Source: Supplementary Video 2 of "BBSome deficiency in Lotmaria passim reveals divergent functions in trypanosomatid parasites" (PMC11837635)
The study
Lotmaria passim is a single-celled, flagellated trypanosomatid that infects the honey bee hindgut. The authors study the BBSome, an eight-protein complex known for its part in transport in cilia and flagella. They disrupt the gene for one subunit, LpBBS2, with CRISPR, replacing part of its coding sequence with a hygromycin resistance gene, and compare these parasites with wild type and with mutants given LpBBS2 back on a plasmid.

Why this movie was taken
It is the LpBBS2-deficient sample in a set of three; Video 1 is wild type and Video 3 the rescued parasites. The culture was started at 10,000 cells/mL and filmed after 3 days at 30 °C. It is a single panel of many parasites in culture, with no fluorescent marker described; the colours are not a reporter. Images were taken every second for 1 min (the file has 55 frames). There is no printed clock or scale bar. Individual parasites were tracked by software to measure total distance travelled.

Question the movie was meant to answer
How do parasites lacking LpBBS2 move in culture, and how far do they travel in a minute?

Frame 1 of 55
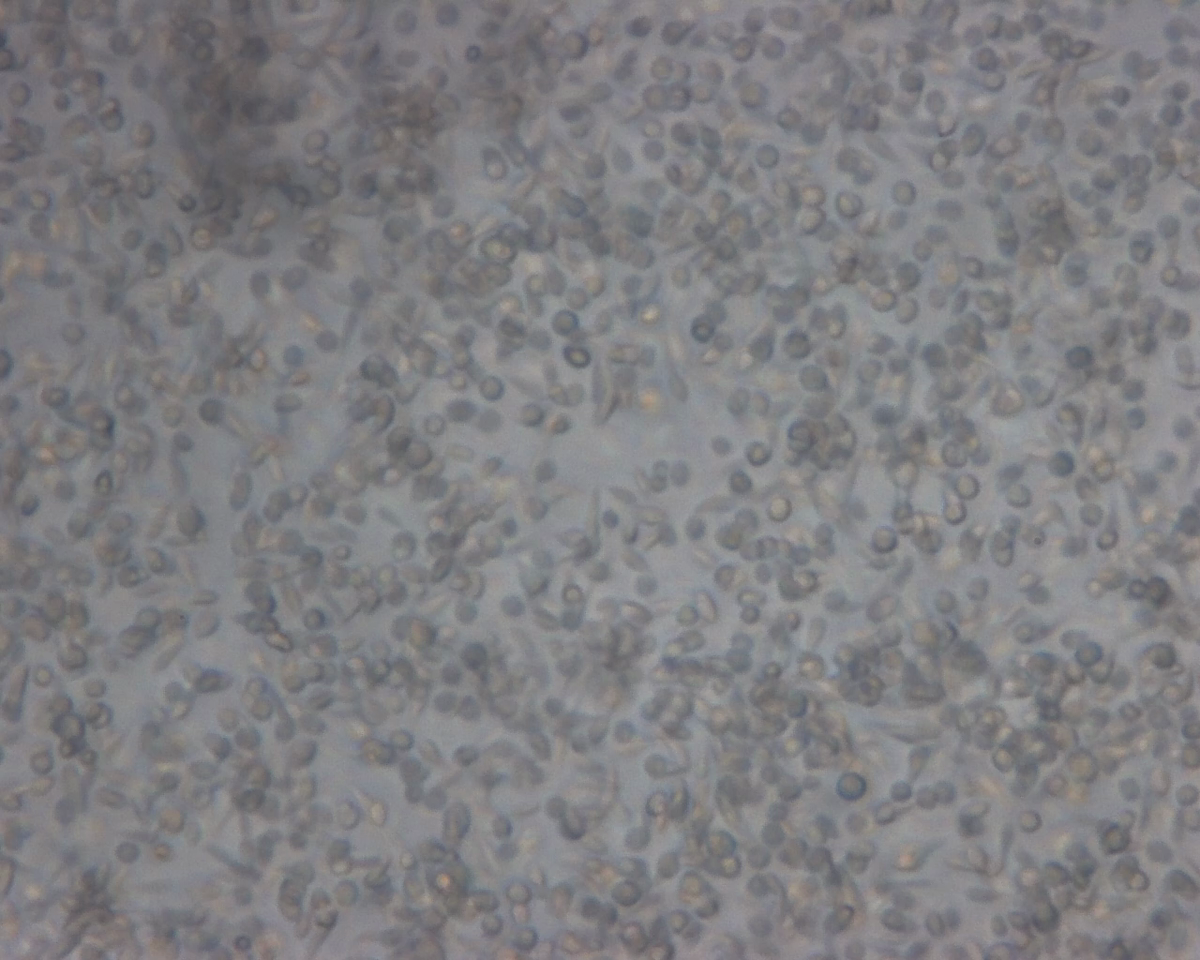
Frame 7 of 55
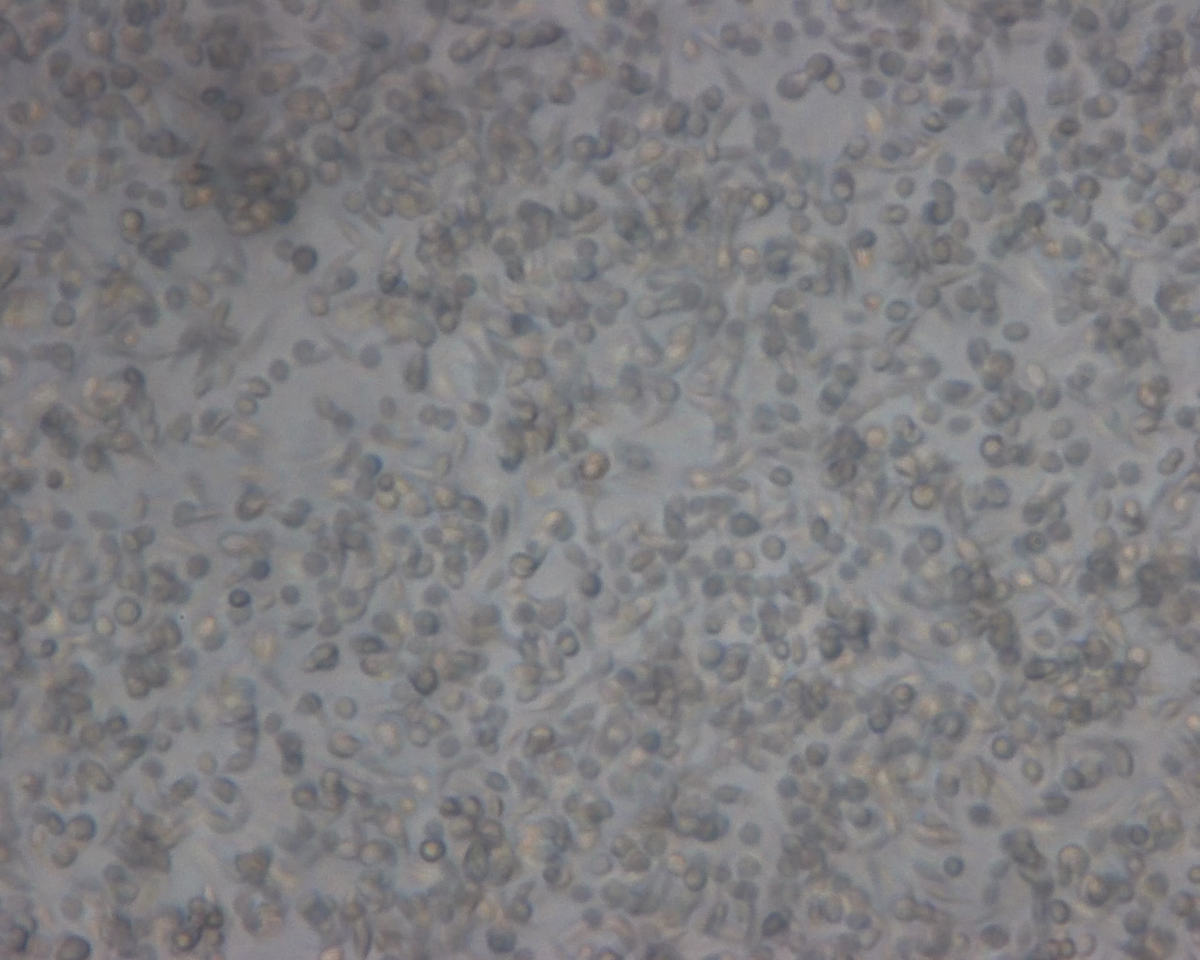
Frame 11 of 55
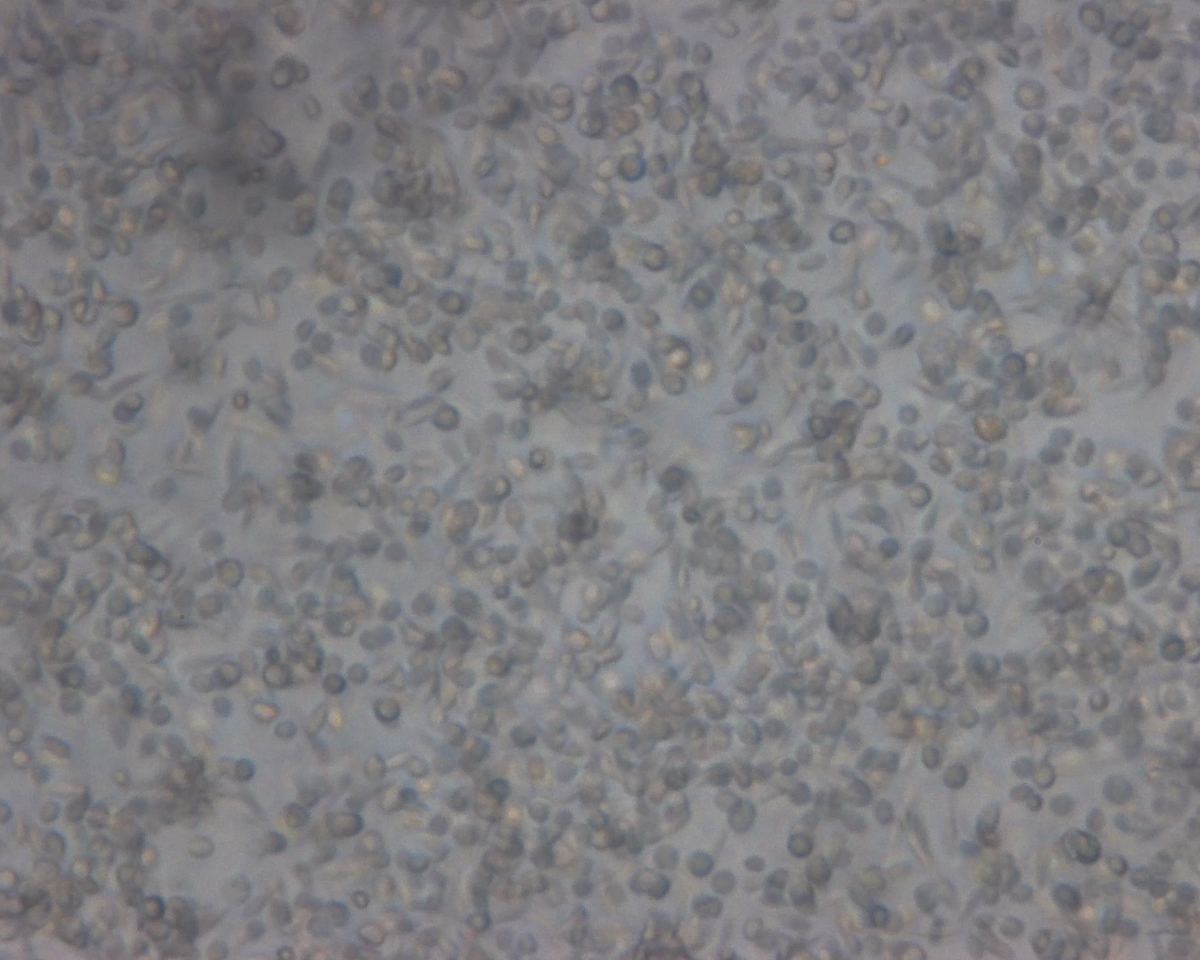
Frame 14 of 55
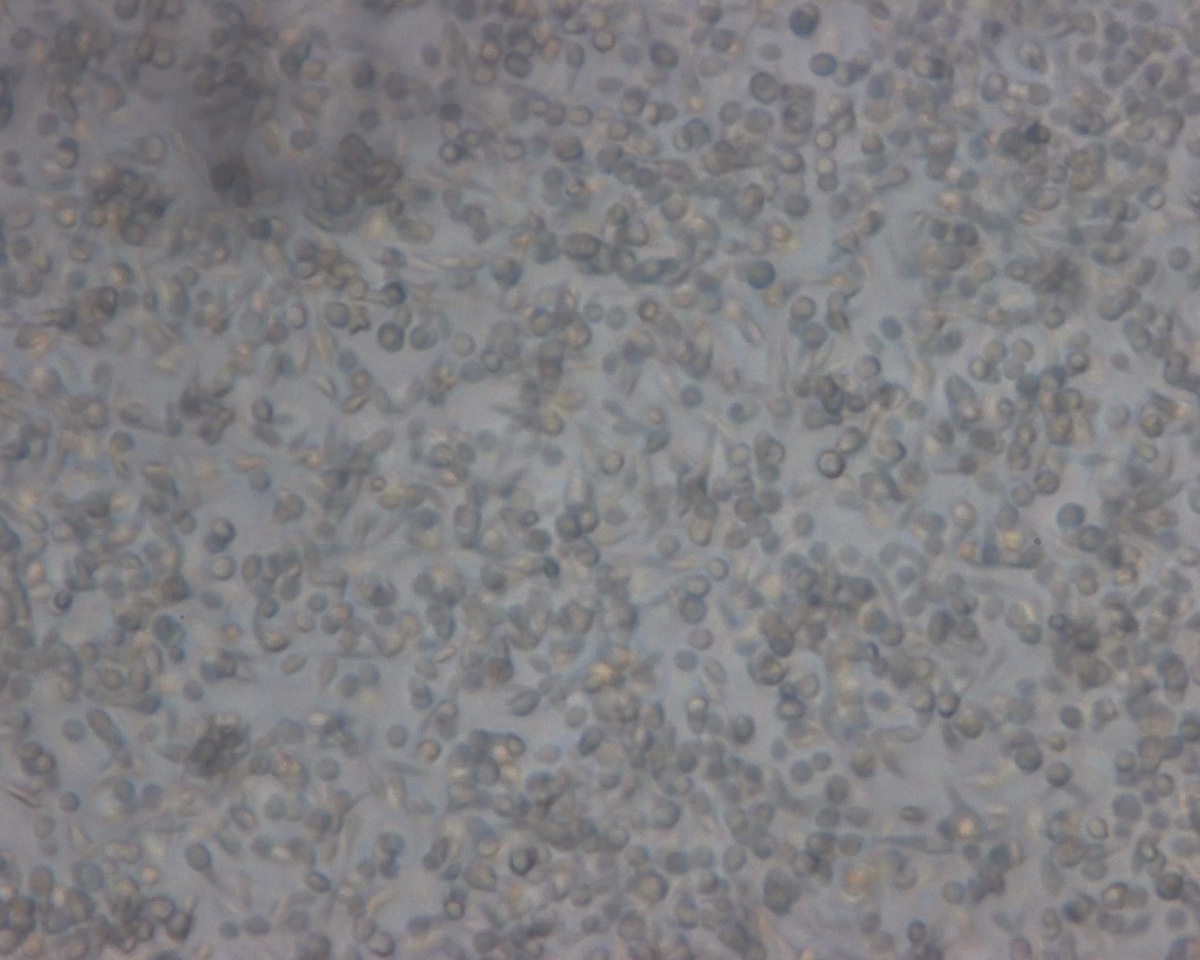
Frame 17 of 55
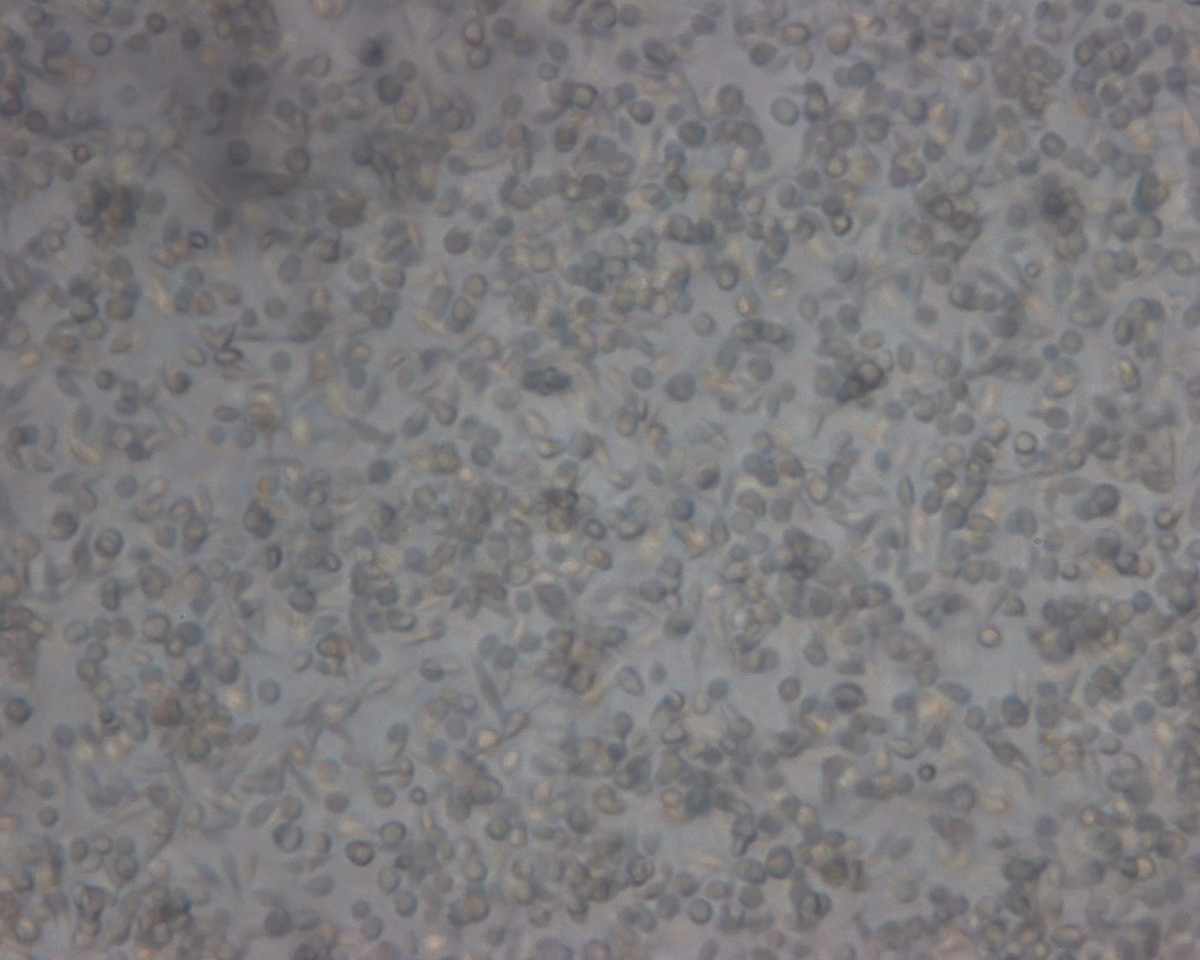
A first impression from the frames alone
A slow, mostly round fraction coexists with fast slender mutants, so the motility defect may be split between subpopulations. Seen: slender cells are redistributed within a second, while a minority of round cells stay within half a cell width. The large dark round cell at frames 49-50 keeps its place as its neighbours change. My notes also found that the field keeps some resemblance over one second, unlike wild type and rescue. Inference: a lower mean distance could come from a nearly non-swimming fraction rather than a uniform slowing, which would point to a different role for LpBBS2, such as maintaining form or flagellum length rather than tuning the beat.

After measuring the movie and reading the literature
Mutant bee parasites: more round, some linger
In one film of honey-bee parasites lacking the LpBBS2 gene, about four in ten separately outlined cell bodies are nearly round (about one in ten in normal and rescued parasites), and the rounder a body is, the more likely a matching one is found close by a second later, although most round bodies are not found again.

What could not be tested comes first. At one image per second, with flagella unresolved, neither two speed classes, nor beating, nor flagellum length in slow cells can be measured. There is one movie per genotype, density is not matched, and the recall of my matching is unknown.

The reader saw slow round cells among fast slender ones in LpBBS2-deficient Lotmaria passim. Such cells are there. Among isolated outlines summed over frames, about 2291 of 6050 are nearly round in the mutant (38%), against 281 of 2684 in wild type (10%) and 280 of 3457 in the rescue (8%). Round bodies are about twice as wide as slender ones, so an end-on view is unlikely.

The mutant field still resembles itself a second later (correlation 0.146), the others do not (0.010, -0.005). In the mutant, matching close by rises smoothly with roundness: 35% of 257 of the roundest bodies against 7% by chance, but 5% of 240 of the most slender against 3%. Re-found round cells still step about 0.4 diameters per second, and the cited cell holds for frames 48-50 only.

Several results limit this. In the round-cell test 417 of 1625 mutant bodies were re-found and 83 were expected by chance, so three quarters were not. Rare round cells in wild type (17 of 136 against 3) and rescue (11 of 138 against 3) also linger, so slow round cells are not unique to the mutant. Yet round mutants linger more than round wild-type cells, so a change of shape mix explains only about half the effect. Slender mutants are slightly above chance too, and a rotation-tolerant test is too noisy to clear them. The largest round bodies are not the slowest.

My reading, about 50% likely, is that more rounded, poorly moving cells contribute most of the slower field; two discrete classes are about 15% likely. Settling into focus, crowding and general slowing remain open, and cause is untested.

The paper reports shorter flagella, smaller bodies and less movement but shows elongated mutant cells. Its distance plot has one main peak and a low tail in every genotype, against the reader's idea. That plot may be insensitive: my approximate linking gives 18.2 px per step in wild type and 18.7 px for frames 20 apart, with a clear difference only in the mutant (15.5 against 18.4).

Nearest in print is a rounded sterol mutant of the same species; Leishmania BBS mutants stay motile. What is left as new is rounding in this mutant at 30 C and its graded link to place-keeping. Fast filming of diluted cells would decide.

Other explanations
Likelihoods are judgements and can overlap.
1. All mutants slowed, round and slender. For: mutant AR>2 excess 0.069 v 0.035 (wild type 0.051 v 0.046); round mutants retained more than round wild type; one lowered main peak in Fig. 4F. Against: graded increase with roundness. About 35% as a substantial contributor, 15% as sole cause.
2. Focal-plane selection: poor swimmers settle and are over-sampled. Untested inference; fits the crowded round field although published counts at 30 C match at day 3 (Fig. 4A). About 50% that it contributes.
3. Crowding or contact slows cells. Density not matched; only isolated outlines measured. Neighbour steps correlate 0.49 below 80 px (14 pairs) but -0.05 at 80-160 px (23 pairs), so no clear evidence. About 20%.
4. Slender cells seen end-on. Against: round about 22 px wide, slender about 11 px; defocus could broaden. About 10%.
5. Stress, death or culture age rather than LpBBS2 itself. Untested; rescue movie argues against a fixed clone defect. About 25% contribution.
6. Artefact: debris, drift, repeated frames. Static background removed, no duplicates, memory gone by about 3-5 frames. <3%.
7. Matching bias to round objects. Null measured per class (round 0.262 v 0.062, slender 0.069 v 0.035), but turning and flexing slender cells lose matches even if slow, and the rotation-tolerant test is too noisy to exclude this. About 20% that it exaggerates the gradient.

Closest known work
Nearest: PMC13142150 (opened by passages): L. passim sterol C-5 desaturase nulls have smaller, rounded bodies at 20 C, cold-sensitive growth and poor bee colonisation. Same: rounding, cold sensitivity and poor infection in this species. Differs: other gene, rounding reported at 20 C, no motility result in the passages.
PMC11837635 (source, opened): same mutant and movie; lower motility and shorter bodies; not roundness or its link to place-keeping.
PMC10939215 (opened by passages): L. passim FCaBP nulls, short flagella and bodies, low motility by the same tracking; infection normal. Other gene; no shape classes seen.
PMC6615630 and PMC12233823, opened by passages: L. mexicana BBS2 nulls have a motile flagellum.
PMC3916885 (opened by passages): L. major BBS1 null, gross shape and motility normal.
PMC11006142 (opened, only reference-list hits; abstract): PKAR3 needed for Leishmania morphogenesis.
Left as new: rounding of many LpBBS2-deficient cells at 30 C in one movie, and its graded link to place-keeping.

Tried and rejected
Single-cell tracks: not possible at 1 frame/s. First segmentation run returned no output. Displacement histograms for two speed classes: only steps below about 20 px rise above chance, so bimodality cannot be tested. Rotation-tolerant matching: chance level for slender cells too high to exclude moderately slow ones. Neighbour correlation: 0.49 from 14 pairs, -0.05 from 23, inconclusive. Size: retention 0.169, 0.281, 0.313, 0.135 across rising area, so the largest are not the slowest, against taking the large cited cell as typical. Stage drift: phase-correlation peaks of a few px in the mutant could be common flow of slow cells; not separated. Claim of a pure shape-mix effect: rejected, since retention of round mutants exceeds that of round wild-type cells.

